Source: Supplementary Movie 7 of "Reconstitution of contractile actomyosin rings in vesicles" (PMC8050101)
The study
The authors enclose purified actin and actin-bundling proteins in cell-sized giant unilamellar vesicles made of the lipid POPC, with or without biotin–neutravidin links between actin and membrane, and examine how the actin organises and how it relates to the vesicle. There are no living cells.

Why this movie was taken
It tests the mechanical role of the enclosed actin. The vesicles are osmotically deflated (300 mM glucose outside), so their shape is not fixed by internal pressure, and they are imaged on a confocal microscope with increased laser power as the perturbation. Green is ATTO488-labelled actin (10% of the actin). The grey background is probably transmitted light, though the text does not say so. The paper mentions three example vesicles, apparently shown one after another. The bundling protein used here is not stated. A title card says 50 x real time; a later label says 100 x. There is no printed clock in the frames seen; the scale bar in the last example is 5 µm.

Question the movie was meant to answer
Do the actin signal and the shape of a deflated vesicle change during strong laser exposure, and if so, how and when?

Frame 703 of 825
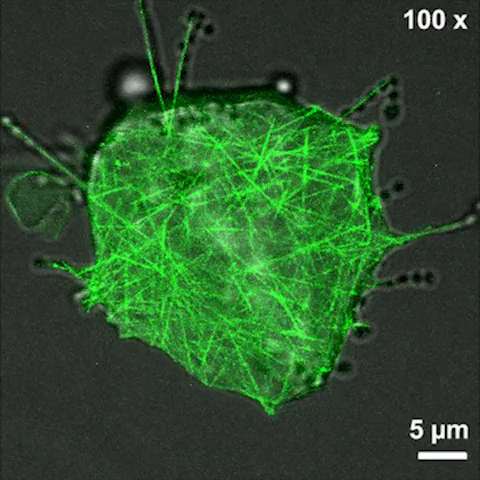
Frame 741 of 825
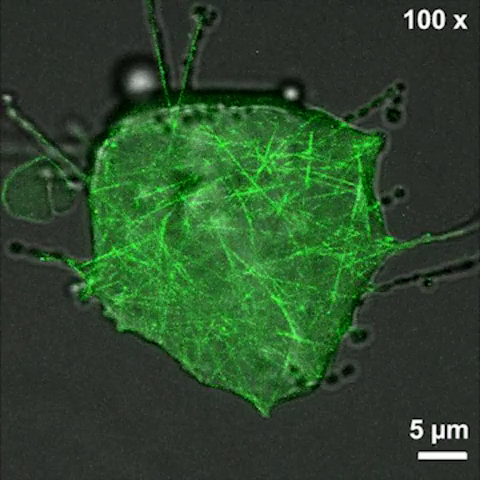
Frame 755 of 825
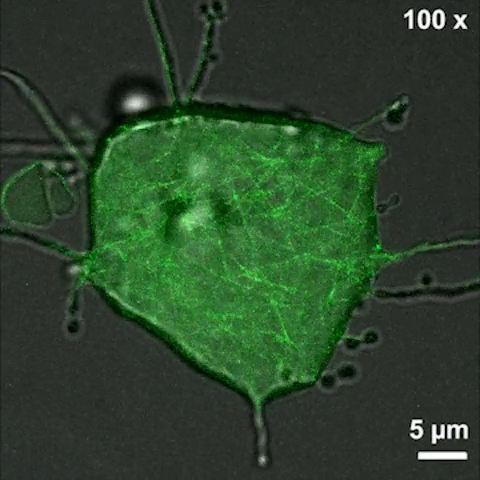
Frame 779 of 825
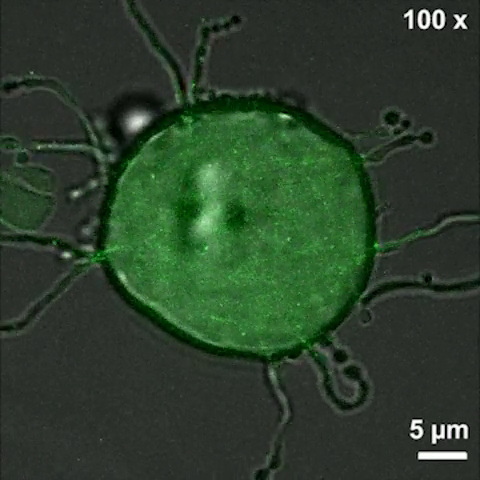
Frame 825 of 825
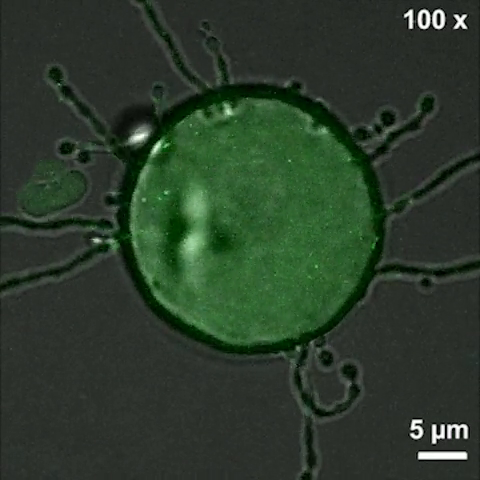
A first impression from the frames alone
A tube with little actin grows outward from a corner just before that corner gives way. Seen: between about 749 and 755 a thin tube appears at the lowest corner. Its tip advances outward by several micrometres with little actin signal, while the conical base draws inward. This corner then rounds first, by 779. Tubes at the side corners also lengthen as bundles fade. Established: actin bundles can push out membrane tubes, and bare membrane can form tubes when spare area and spontaneous curvature favour them. Inference: as the scaffold fails, membrane is expelled into tubes without an actin push, perhaps because photo-oxidised lipids add area or leaflet asymmetry. Actin disassembly would then switch off corners but switch on tubes, the reverse of the usual filopodium model. A tube swinging or drifting into focus could look similar.

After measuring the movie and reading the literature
Collapsing actin-filled vesicle pushes out nearly actin-free membrane tubes
In one floppy artificial vesicle whose actin scaffold was dissolved by laser light, thin tubes with almost no actin grew out of both of its two tube-free corners while those corners were still sharp, as the vesicle began to round up.

What could not be tested comes first: there is no z-stack, membrane dye or actin-free deflated control, and the effect is clear in one of three vesicles. The cause is therefore inferred.

A deflated vesicle has more membrane than its volume needs. Here an actin network holds that slack in an angular shape until laser light dissolves it. The first reader saw a thin, actin-poor tube leave the lowest corner of the third vesicle just before that corner collapsed.

The tube is real. Its tip moves outward 5-6 um over about four acquisitions (745-759) while its base moves in about 1.6 um (pictures). Averaging the eleven earlier acquisitions reveals no trace of it, although the same measure shows it strongly from frame 749. Green in its far part is about one unit above background, against about 19-27 in a neighbouring tube with an actin core. The corner keeps its angle until 759 and opens afterwards. The upper-right corner repeats this: nothing until 759, a bead at 763, then a lengthening tube while the corner is still 118-119 degrees. So both corners without a tube made one. Other tubes lengthened from existing tubes, bead chains or clusters.

Three points go against the original account. The bottom corner does not round first. Its very tip, measured with short arms, blunts by 755 as the tube grows. The whole outline was already shrinking when tubes appeared.

The best explanation is that membrane no longer needed by the rounding body passes into tubes. Projected area falls from 844 to 584 um2 as visible tube length rises about 70 um, and a rough constant-volume estimate matches in magnitude. But step-to-step changes correlate only weakly (r -0.27), and tube length lags area loss between 741 and 767; tubes leaving the frame may explain this. Oxidised lipids are not required, yet they are not excluded. A neighbour under the same scan makes no visible tubes, and another study reports no effect of light without actin.

The source paper reports the rounding, and Fig. 6b shows the longer tubes without comment in the passages read. PMC7680900 already shows light dissolving bundles, rounding and leftover actin-free protrusions; passive tubes as membrane stores are known. What remains is modest: in this vesicle, tubes begin and advance at actin-held corners as the scaffold is lost.

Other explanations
(a) Photo-oxidised lipids add area or asymmetry and drive tubes. For: strong light; light-driven area gain and budding is known with a photoswitch (PMC6096984, abstract only); the lag of tube length behind area loss leaves room for it. Against: rough budget closes without it; a neighbouring small vesicle makes no visible tubes (n = 1, it hardly changes shape); PMC7680900 reports no shape effect of long exposure without actin (other lipids and dose). As main driver 0.18; as contributor not excluded.
(b) Existing tube tilts or drifts into focus. For: tip contrast changes from bright to dark, so the tube does move in z. Against: no trace in the 11-acquisition average, tip advances through four successive acquisitions, and a second corner does the same with a bead-first start. A tube far out of the plane would not be detected. 0.08.
(c) Residual bundle or polymerisation pushes the tip. Against: distal G-R about 1 unit above background versus about 19-27 for a real core. Caveat: an out-of-plane tube loses green; green cones persist at both bases. 0.06.
(d) Left behind by the retreating body: false for 745-759, true afterwards.
(e) Flow or drift: tubes lengthen in several directions at once. 0.03.

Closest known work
Nearest: PMC7680900 (opened). Same: 488 nm light dissolves fascin-actin bundles in vesicles, shape returns to spherical, already protruded membrane becomes actin-free and destabilised; no light effect without actin. Differs: its protrusions were made by bundles beforehand. Left as new: tubes starting and advancing at corners during disassembly (its videos were not viewable, so they may show this).
PMC4490354 (opened in passages): surplus membrane is stored passively in tubes when required area falls, as in confined synthetic bilayers (cites Staykova 2013, not opened). Same principle, different system.
PMC9134502 (opened in passages): DNA cortex deforms deflated vesicles; no tube outgrowth on disassembly in what was read.
PMC5915599 (opened by keyword): nothing relevant found.
Abstract or opening only: PMC11187966 (light-increased area stored in nanotubes), PMC6096984 (light-driven area gain and budding), PMC6465328, PMC6081385 (vesicle shapes and nanotubes).

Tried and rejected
'Bottom corner rounds first' rejected by angles. Tight area-to-length coupling not supported by differences (r -0.27). First mask (opening radius 7) kept tube stubs, replaced by radius 14. Skeleton length includes halo spurs and loses off-screen tubes. Splices checked: repeats only in 703-825. Example 1 rim dots could not be separated from focus. Movies 4 and 6 have no matching condition. Earlier belief that only the bottom tube starts at a bare corner was wrong: the upper-right corner does too.

